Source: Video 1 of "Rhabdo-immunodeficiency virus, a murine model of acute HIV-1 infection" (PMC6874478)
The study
The authors build chimeric viruses (RhIV) from vesicular stomatitis virus (VSV), replacing the ectodomain and transmembrane parts of its glycoprotein G with those of HIV-1 Env, so that entry depends on human CD4 and a coreceptor. They test these viruses in cultured cells and in transgenic mice expressing human CD4 and CCR5.

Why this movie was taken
It is part of the basic description of the virus in culture. Monolayers of human 293T cells expressing CD4 and CCR5 were infected at low MOI (0.0001) with RhIV AD17(GFP), which carries Env from a CCR5-using transmitted/founder HIV-1 strain and a GFP gene, so infected cells make GFP. At 6 h after infection, individual GFP-positive cells were located and centred in the field. Layout: left, greyscale transmitted-light view; right, GFP (green); the two rows appear to be two separate fields (not stated). Images every 5 min from 6 to 30 h after infection, in an incubator microscope; the file's frame count does not exactly match this. No clock or scale bar is visible in the frames supplied.

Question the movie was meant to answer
Starting from a single GFP-positive cell, where and when does GFP appear in other cells, if at all, and what happens to the cells over time?

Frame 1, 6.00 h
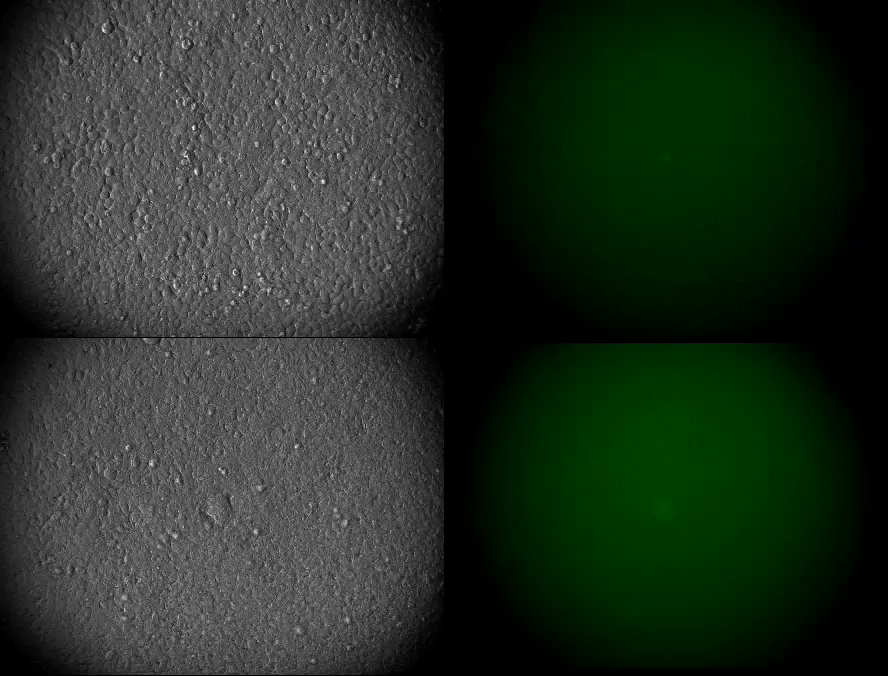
Each field is a confluent sheet of human 293T cells carrying CD4 and CCR5, the two receptors RhIV needs now that HIV-1 Env has replaced most of VSV's G. Env binds CD4, then CCR5, and refolds to fuse the viral and cell membranes. From work on VSV, the viral polymerase then transcribes and copies the RNA genome in the cytoplasm, and new virions bud from the plasma membrane. GFP is one of the viral genes, so it reports viral gene expression, not merely bound virus. Env displayed on an infected cell can also engage receptors on its neighbours and fuse the cells into a syncytium. The experiment therefore asks whether infection passes to distant cells through released virus, to adjacent cells, or by fusion.

At 6 h, infection is confined to one faint GFP focus per field, as expected at so low an MOI; the broad glow around it is background, not infected cells. The upper focus is about cell-sized, and its monolayer looks intact, with scattered rounded cells that lack detectable GFP. The lower focus is wider and coincides with a raised body several cells across, possibly an early syncytium, although a tight cluster of cells cannot be excluded.

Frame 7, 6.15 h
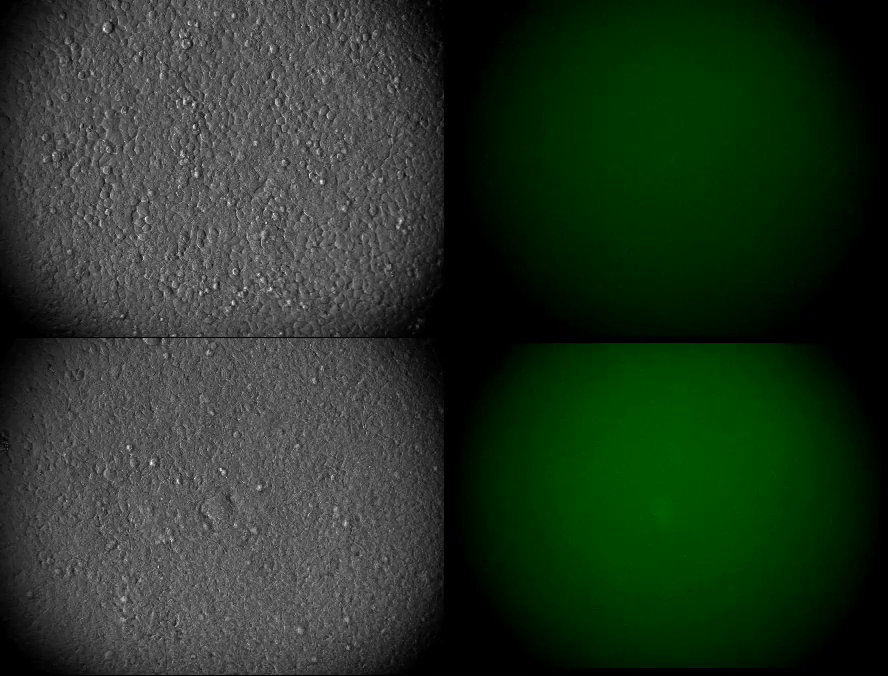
Fusion with neighbours has probably already begun, although no separate new focus is clear yet. In the lower field the GFP patch grows by about a quarter in area over these nine minutes without dimming, and the smooth, border-free body beneath it lengthens slightly. That favours an early syncytium taking in the cells at its edge over a fixed cluster of cells. A newly entered genome would be too slow to explain it, because it must first be transcribed and translated and its GFP must mature.

In the upper field the compact, cell-sized focus loses its core: its brightness above the surroundings roughly halves within minutes while a fainter signal is found over a wider patch. An infected cell that opens fusion pores to one or two neighbours would share its GFP with them and fade in this way. The monolayer there shows no local rounding or gap, so death is unlikely. The signal is close to noise and a small focus shift could contribute, so this remains a guess.

The glow rises smoothly across both fields without following cell outlines, so it is background and not a wave of viral gene expression.

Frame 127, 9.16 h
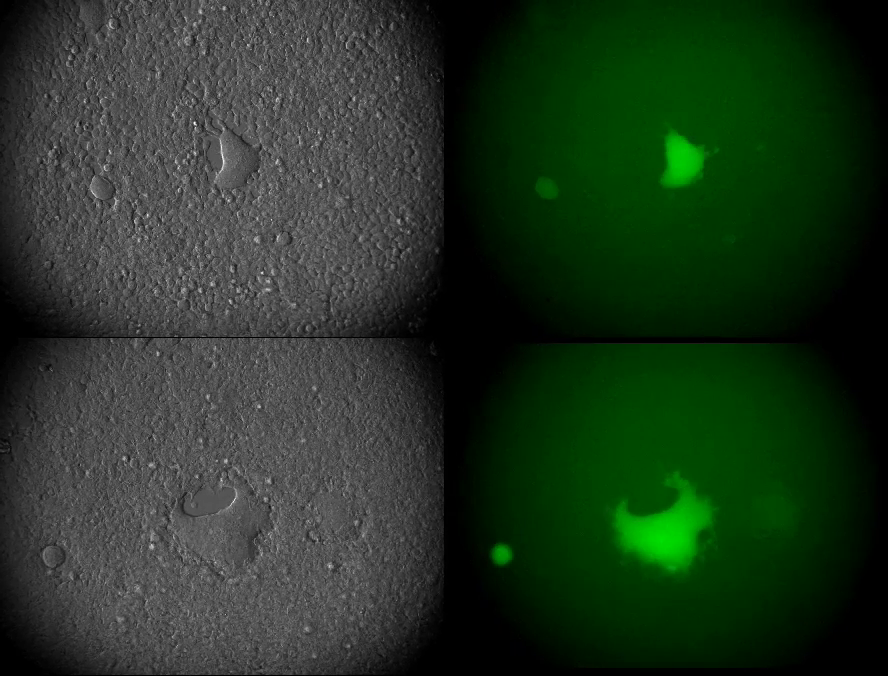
Env-driven fusion is now clearly spreading infection: both central foci have become syncytia. In other work, a VSV-expressed Env-G hybrid was enough to fuse cells bearing CD4 and CCR5 (PMC4162551). The lower body covers about four times its 6 h area by 6.7 h. The upper focus reappears by about 6.5 h as a patch more than twice the width of the original cell, which supports dilution into fusion partners. Each spreads contiguously as a smooth body without internal cell borders. Absorbed neighbours share their cytoplasm, so GFP and probably viral genomes reach them without a new round of virion entry. GFP brightens most steeply after about 8 h, so synthesis then outpaces dilution.

A compact third focus shows the sequence most plainly. It lies well to the left in the lower field, emerges from about 6.3 h as a cell-sized spot and brightens until 7.3 h. By 7.6 h its peak has fallen to less than half while its area has doubled and its summed GFP has not fallen; a smooth round syncytium then forms and brightens.

A GFP-free gap opens beside the lower syncytium by 7.65 h, and later beside the upper one. Each syncytium is probably pulling its cytoplasm inward and baring the substrate, though a large vacuole is possible.

Other GFP-positive bodies appear in both fields, and one beside the upper syncytium is absorbed between about 8.2 and 8.7 h. Released virus could have seeded them, but late-expressing cells from the inoculum are equally possible, and likelier for the 6.3 h focus.

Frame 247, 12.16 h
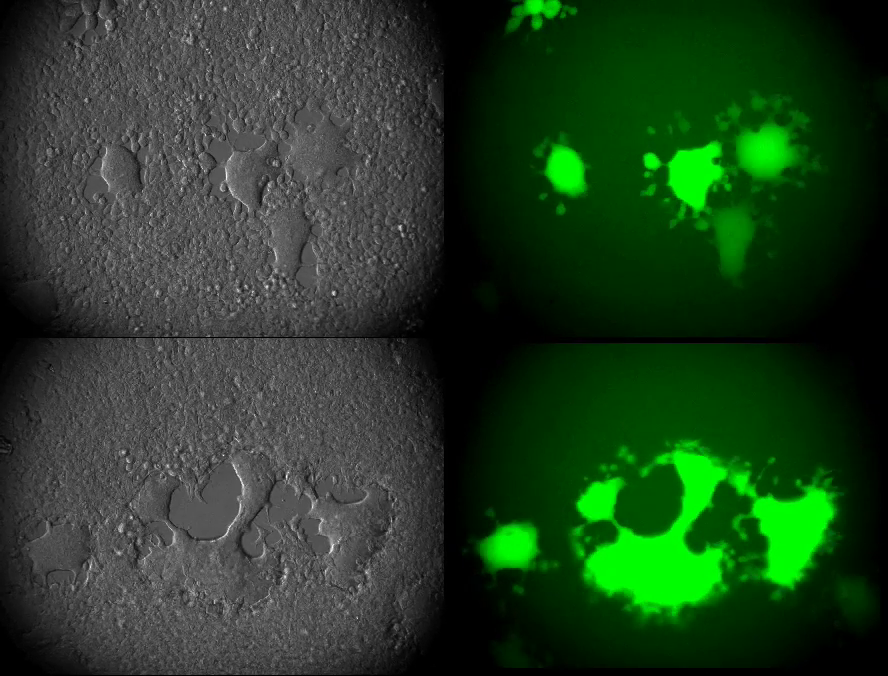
Fusion now drives rapid growth at several sites, and fusion seems able to run ahead of GFP accumulation. The clearest case is the compact, bright body away from the main syncytium in the lower field: between about 10.2 and 10.7 h it gives way to a dimmer, patchy group spanning several cells, which then smooths and brightens by 12.16 h. Its mean brightness nearly halves while its area more than doubles, so its summed GFP changes little at first, then rises about fourfold. Fusion pores probably let its GFP dilute into uninfected neighbours before continued viral expression restored the signal. Likewise, the large syncytium beside the main one is already broad while its GFP is faint, then brightens throughout.

The main lower syncytium enlarges around widening gaps, which fits contractile retraction from the substrate. In the upper field the early gap closes as the syncytium rounds up near 10 h; new gaps then open, so retraction can reverse.

Small GFP-positive cells now fringe most syncytia, perhaps through partial fusion or local virus. More distant foci keep appearing, which favours released virus, but late-expressing inoculum cells are not excluded.

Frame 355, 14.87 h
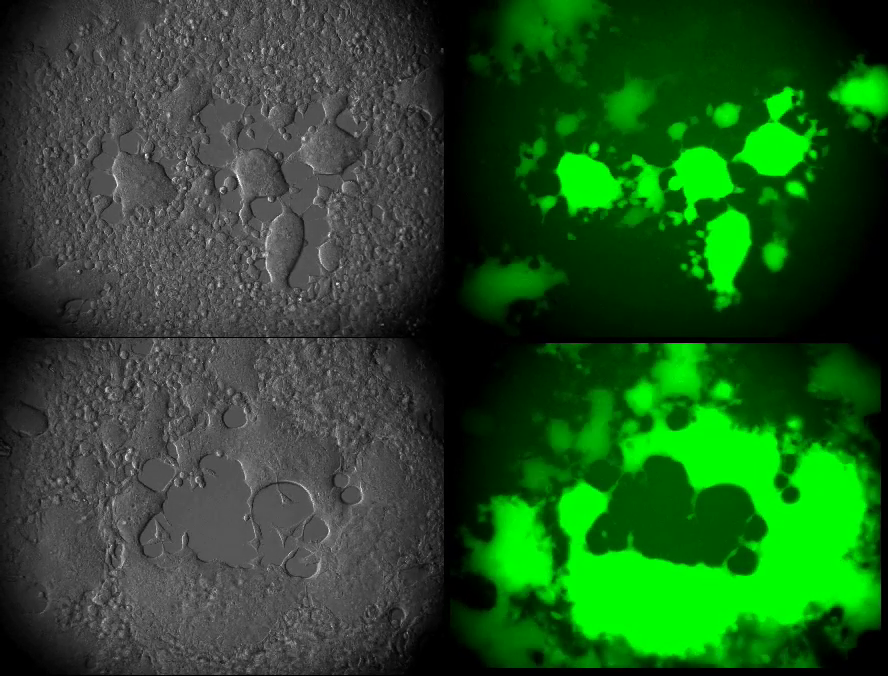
The lower syncytia now fuse with one another while pulling themselves apart inside. The upper arm of the main syncytium joins the large one beside it by about 13.5 h, and by about 14.4 h cells between that one and the lower mass are absorbed too. Meanwhile, the bridge across the gaps thins, snaps between 12.61 and 13.06 h, and recoils. That, with the scalloped inner edge, supports tension baring the substrate over a large vacuole. The outer edge advances as fusion recruits neighbours.

In the upper field, syncytia brighten but mostly compact, and gaps widen around them. The central one becomes lobed at 14.42 h, then smooths, so this is reversible contraction, not evident lysis. Top left, a bright cluster spreads and dims, probably diluting GFP into new fusion partners.

Several separate faint patches emerge above the lower syncytium by 14.4–14.9 h. So many at this MOI favour secondary infection by released virus, although fusion from outside the field could contribute.

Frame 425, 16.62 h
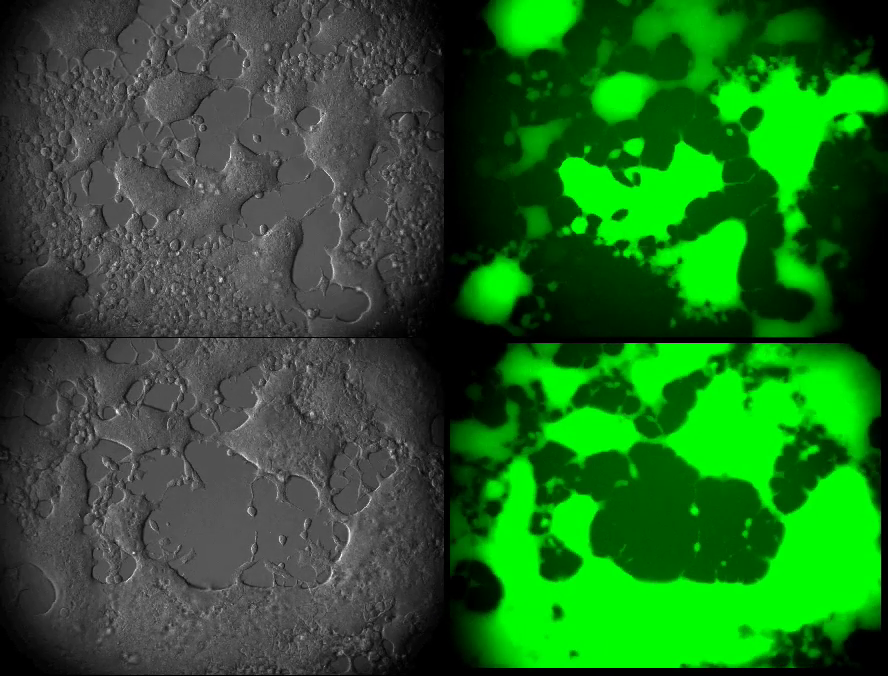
Syncytium-to-syncytium fusion now takes over in the upper field too, so infection spreads by mergers as well as by recruiting single cells. By 15.75 h the left and central syncytia have absorbed the cells between them and share one smooth body, and the right syncytium joins the one at the field edge by about 16 h. Beside the lowest syncytium, a compact GFP-positive body is joined by 15.4 h to a strand reaching down from the right syncytium. It loses its outline and feeds into a long strip that fades toward its free end, then brightens throughout and meets a separate dim patch around a new gap. Here GFP delivered from the bright partner could account for much of the recovery, so it does not by itself show renewed viral expression. The intact cells left of the lowest syncytium remain largely GFP-negative, so local contact still dominates there.

In the lower field, the faint patches brighten and coalesce, but the ring then thins to a strand above the main gap by 16.62 h. Tension probably outpaces recruitment there. Small remnants stranded in the gap keep their GFP, suggesting sealed fragments torn from retracting cytoplasm, not wholesale lysis.

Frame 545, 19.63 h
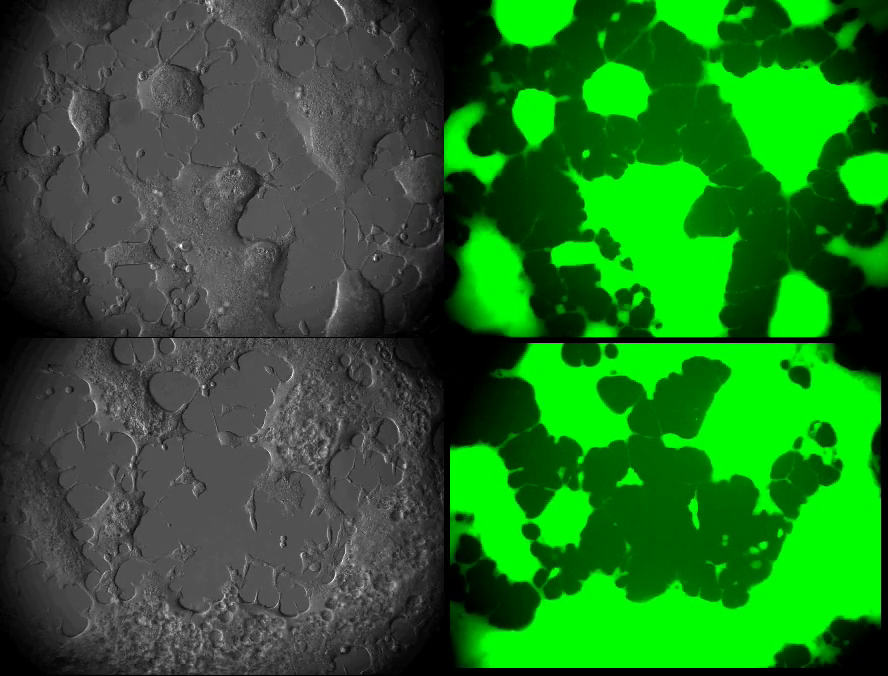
Fusion has nearly exhausted the single cells, and the older syncytia are now changing internally. In the upper field, the central and lowest syncytia merge by about 17.3 h. Their shared edge then advances through the largely GFP-negative cells to the left, with small GFP-positive cells and patches at the front, and few separate cells remain there by 19.63 h. The lower-left syncytium broadens and dims near 17.6 h, then brightens, again consistent with dilution followed by renewed viral expression.

With few partners left, contraction dominates: bare substrate widens, crossed by thin strands that are probably retraction fibres at persisting adhesions. In the lower field, the main gap's edge becomes scalloped and spiked.

There the syncytia also turn coarse and pitted. The change emerges along the bottom from about 17 h and at upper right almost together with it, and both are strongly pitted by about 17.6 h. This is probably cytopathic vacuolation or surface blebbing, further advanced than in the upper field. GFP remains confined to the bodies, arguing against wholesale lysis, although its clipped signal could hide partial leakage.

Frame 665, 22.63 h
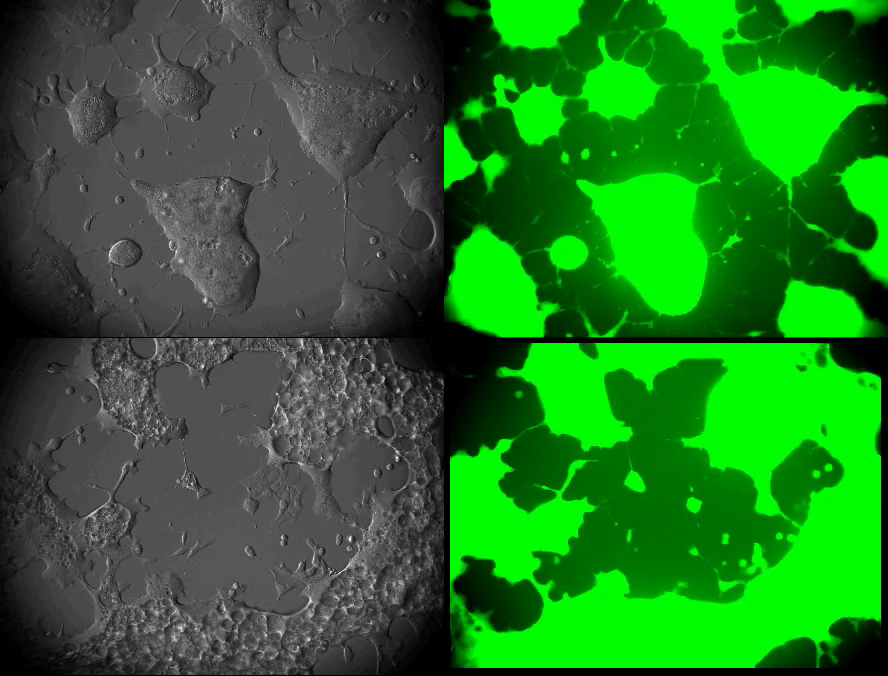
With almost no partners left to recruit, contraction and cytopathology now dominate. In the upper field, the central syncytium releases its lower end by about 21 h and draws into a compact wedge, steadily rather than in one snap. The small body beside it shortens from a strip into a sphere by 22.63 h, while its neighbours above bristle with retraction fibres. Failing adhesion under continuing cortical tension probably explains this; GFP-positive strands and fragments left on the substrate mark former attachments.

In the lower field, the pitted texture coarsens into packed, rounded compartments at upper right and along the bottom, then involves the right flank clearly by about 22 h. Swelling or merging vacuoles are likely, though large surface blebs could look similar. The upper syncytia remain finely granular, so contraction can precede this change.

GFP stays sharply bounded, so wholesale lysis is still not evident. The haze around the upper syncytia could be stray light from thicker, brighter bodies, although slight leakage cannot be excluded.

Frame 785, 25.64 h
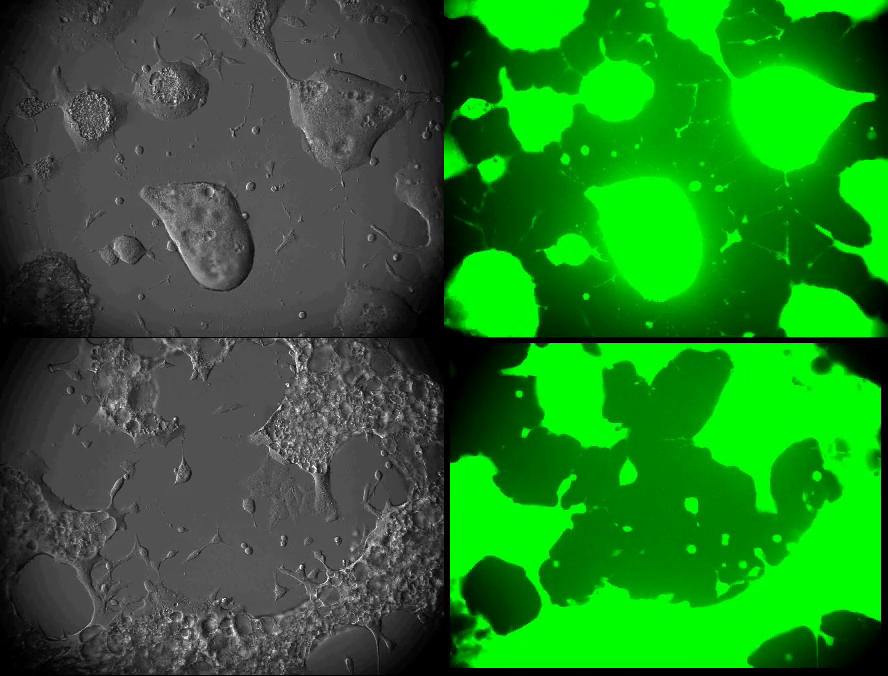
The syncytia are losing their last anchors, and cytopathology has now reached the upper field. The central wedge sheds its upper-right tether by about 24.6 h and rounds into a smooth teardrop, while the right syncytium loses its lower tether and becomes rounder. Cortical tension probably dominates once adhesions fail. Contraction is not universal: the small sphere blebs near 23.1 h, then extends thin skirts, and the two upper-left syncytia trade spikes for flat margins around coarsening centres. Some therefore retain, or regain, adhesion and a working cytoskeleton. The lower-left syncytium also coarsens, so the texture change follows contraction here, with a delay.

In the lower field, the packed compartments take divergent courses. At upper left, and in places along the bottom, many small ones give way to a few large, rounded ones by about 24.6 h, which fits vacuoles merging. Along the right flank they instead become smaller and less distinct by 25.1–25.6 h, as if vacuoles collapsed or blebs retracted. The left-hand bridge also breaks by about 24.1 h.

GFP remains sharply bounded in most bodies. The growing haze centres on the rounding syncytia, favouring stray light from thicker cytoplasm, though some leakage remains possible.

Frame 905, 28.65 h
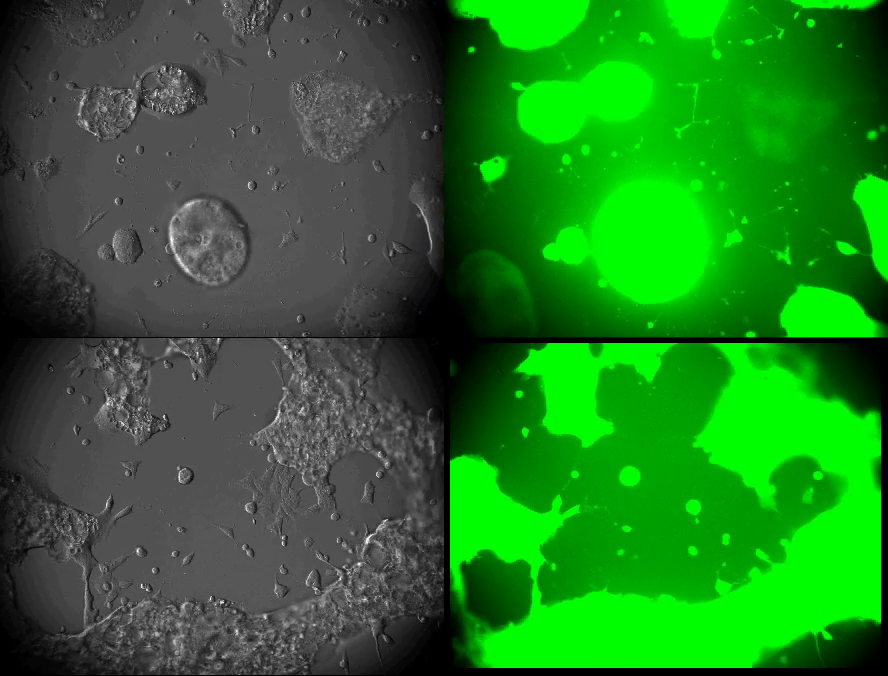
Syncytia have begun to die by losing membrane integrity. In the upper field, the right syncytium has drawn in its corners when, near 26.6 h, a bright GFP plume bursts from its upper side and spreads over the bare substrate. The plume disperses within about ten minutes, the syncytium empties inward from that side and its saturated core is gone by about 27.1 h, leaving a flattened, granular ghost in place. The plasma membrane has evidently ruptured and released soluble GFP into the medium while the insoluble remains stay attached; bleaching cannot explain this, since neighbours stay bright. The lower-left syncytium empties more slowly, patchily from about 26.6 h and almost completely by 28.65 h, without an obvious plume, suggesting a smaller breach or partly trapped cytoplasm. Its coarsening came first, but the right one was smoother, so coarsening is not a reliable prelude to lysis.

The central teardrop becomes a sphere yet keeps its GFP, showing that rounding and rupture are separable. The two upper-left syncytia also round up and press together, without clear fusion. Released GFP may add to the rising haze.

In the lower field, the syncytia look finer and blurrier, perhaps as they lift from the substrate, but keep most of their GFP; clipping could hide partial leakage.

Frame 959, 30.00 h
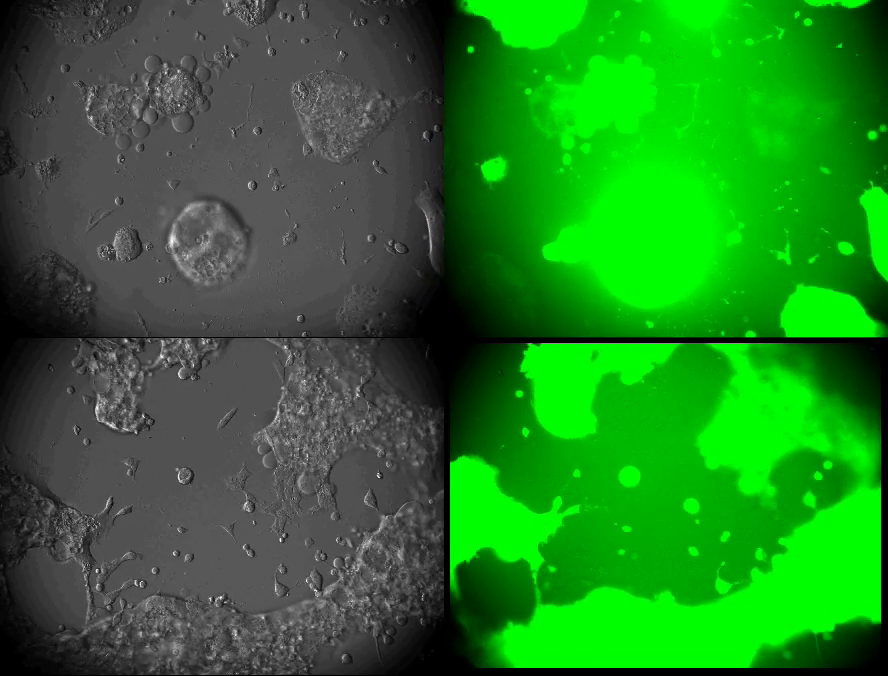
Membrane failure now affects more syncytia. In the upper-left pair, the left member begins blebbing by about 28.75 h and the right one about six minutes later, and the blebs of both swell into smooth balloons, GFP-filled on the right one. Cortex probably detaches from a membrane that still retains cytoplasm. The left member then loses GFP from about 29.3 h and is a patchy, granular remnant by 30.00 h, while the right one stays bright. The pair's separate fates support contact without fusion, and similar blebs can precede either outcome within this time.

The central sphere stays bright, but the glow across the upper field jumps by about 10–17% between 29.45 and 29.55 h, most strongly beside the sphere, and then eases only slightly. Nearby fragments remain sharp and the lower field does not jump, so a release of GFP into the medium is plausible. The source could be the sphere or a syncytium elsewhere; clipping hides any loss inside the sphere.

In the lower field, the upper-right syncytium becomes patchy from its outer flank inward after about 29.3 h, while large blebs appear at its lower end, so lysis has probably begun there too. The upper-left syncytium instead retracts its jagged tip into a smooth, rounded end, and the bottom one stays bright. Thus each syncytium lyses on its own schedule, after fusion has consumed nearly all the monolayer.

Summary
RhIV turns a monolayer of separate cells into a few giant ones, and these then begin to die individually. Viral genes drive GFP, and Env reaching the cell surface probably fuses infected cells with CD4/CCR5-bearing neighbours, pooling their cytoplasm. At 6 h each field held one faint GFP focus; within the first half hour the lower one was enlarging and the upper one had probably diluted its GFP into neighbours. By 9.16 h both foci were syncytia that spread contiguously while brightening, so GFP synthesis outpaced dilution. Separate foci appeared from about 6.3 h and multiplied by 12–15 h. Syncytia merged with one another from about 13.5 h in the lower field and 15.75 h in the upper. By 19.63 h few single cells remained. Contraction, probably cortical tension acting on failing adhesions, bared the substrate and left strands and GFP-positive fragments. Coarse, pitted cytopathology emerged from about 17 h in the lower field and later in the upper. From about 26.6 h some syncytia lost nearly all their GFP, one in a visible burst, and left granular remnants, while others stayed bright to 30 h.

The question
The movie answers this partly. It shows clearly that GFP spreads first and mostly by contact: each starting focus grows as a continuous, border-free body (9.16 and 12.16 h), then joins others (16.62 h). It also shows the cells' fate: fusion, retraction (25.64 h) and, for some, loss of GFP (26.6–30.00 h). GFP does appear at a distance, from about 6.3 h and more widely by 12.16–14.9 h. However, released virus, late-expressing inoculum cells and syncytia entering from outside the field cannot be separated; the 6.3 h focus is so early that an inoculum cell is likelier. The upper focus fits a single-cell origin, but the lower one was already several cells wide at 6 h. GFP appearance also lags infection, so entry times remain unknown.

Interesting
1. Compact GFP-positive bodies dimmed as they broadened, then brightened (same lower-field site, 7.3–7.6 h and 10.2–12.16 h; probably the upper focus at 6.0–6.5 h). In the first two events area at least doubled while summed GFP changed little or rose modestly, so fusion probably dilutes GFP before viral expression restores it. I am fairly confident. Preloading uninfected cells with a second dye and adding a fusion inhibitor would test this.

2. Lower-field syncytia became packed with rounded compartments by about 22 h. By 25–26 h these had given way to a few large ones in some regions but become small and indistinct along the right flank. Merging vacuoles fit the first and collapsing vacuoles or retracting blebs the second; my confidence is low. Confocal imaging with membrane and fluid-phase dyes would distinguish them.

3. Rounding and lysis were separable: the upper right syncytium released a GFP plume near 26.6 h and emptied within about half an hour, whereas the central one became a sphere yet stayed bright. The plume shows that the membrane ruptured, but its trigger is unknown; lytic death signalling or mechanical failure are guesses. A membrane-impermeant DNA dye would time rupture, and myosin or death-pathway inhibitors would test the cause. Unsaturated GFP imaging would reveal partial leakage.

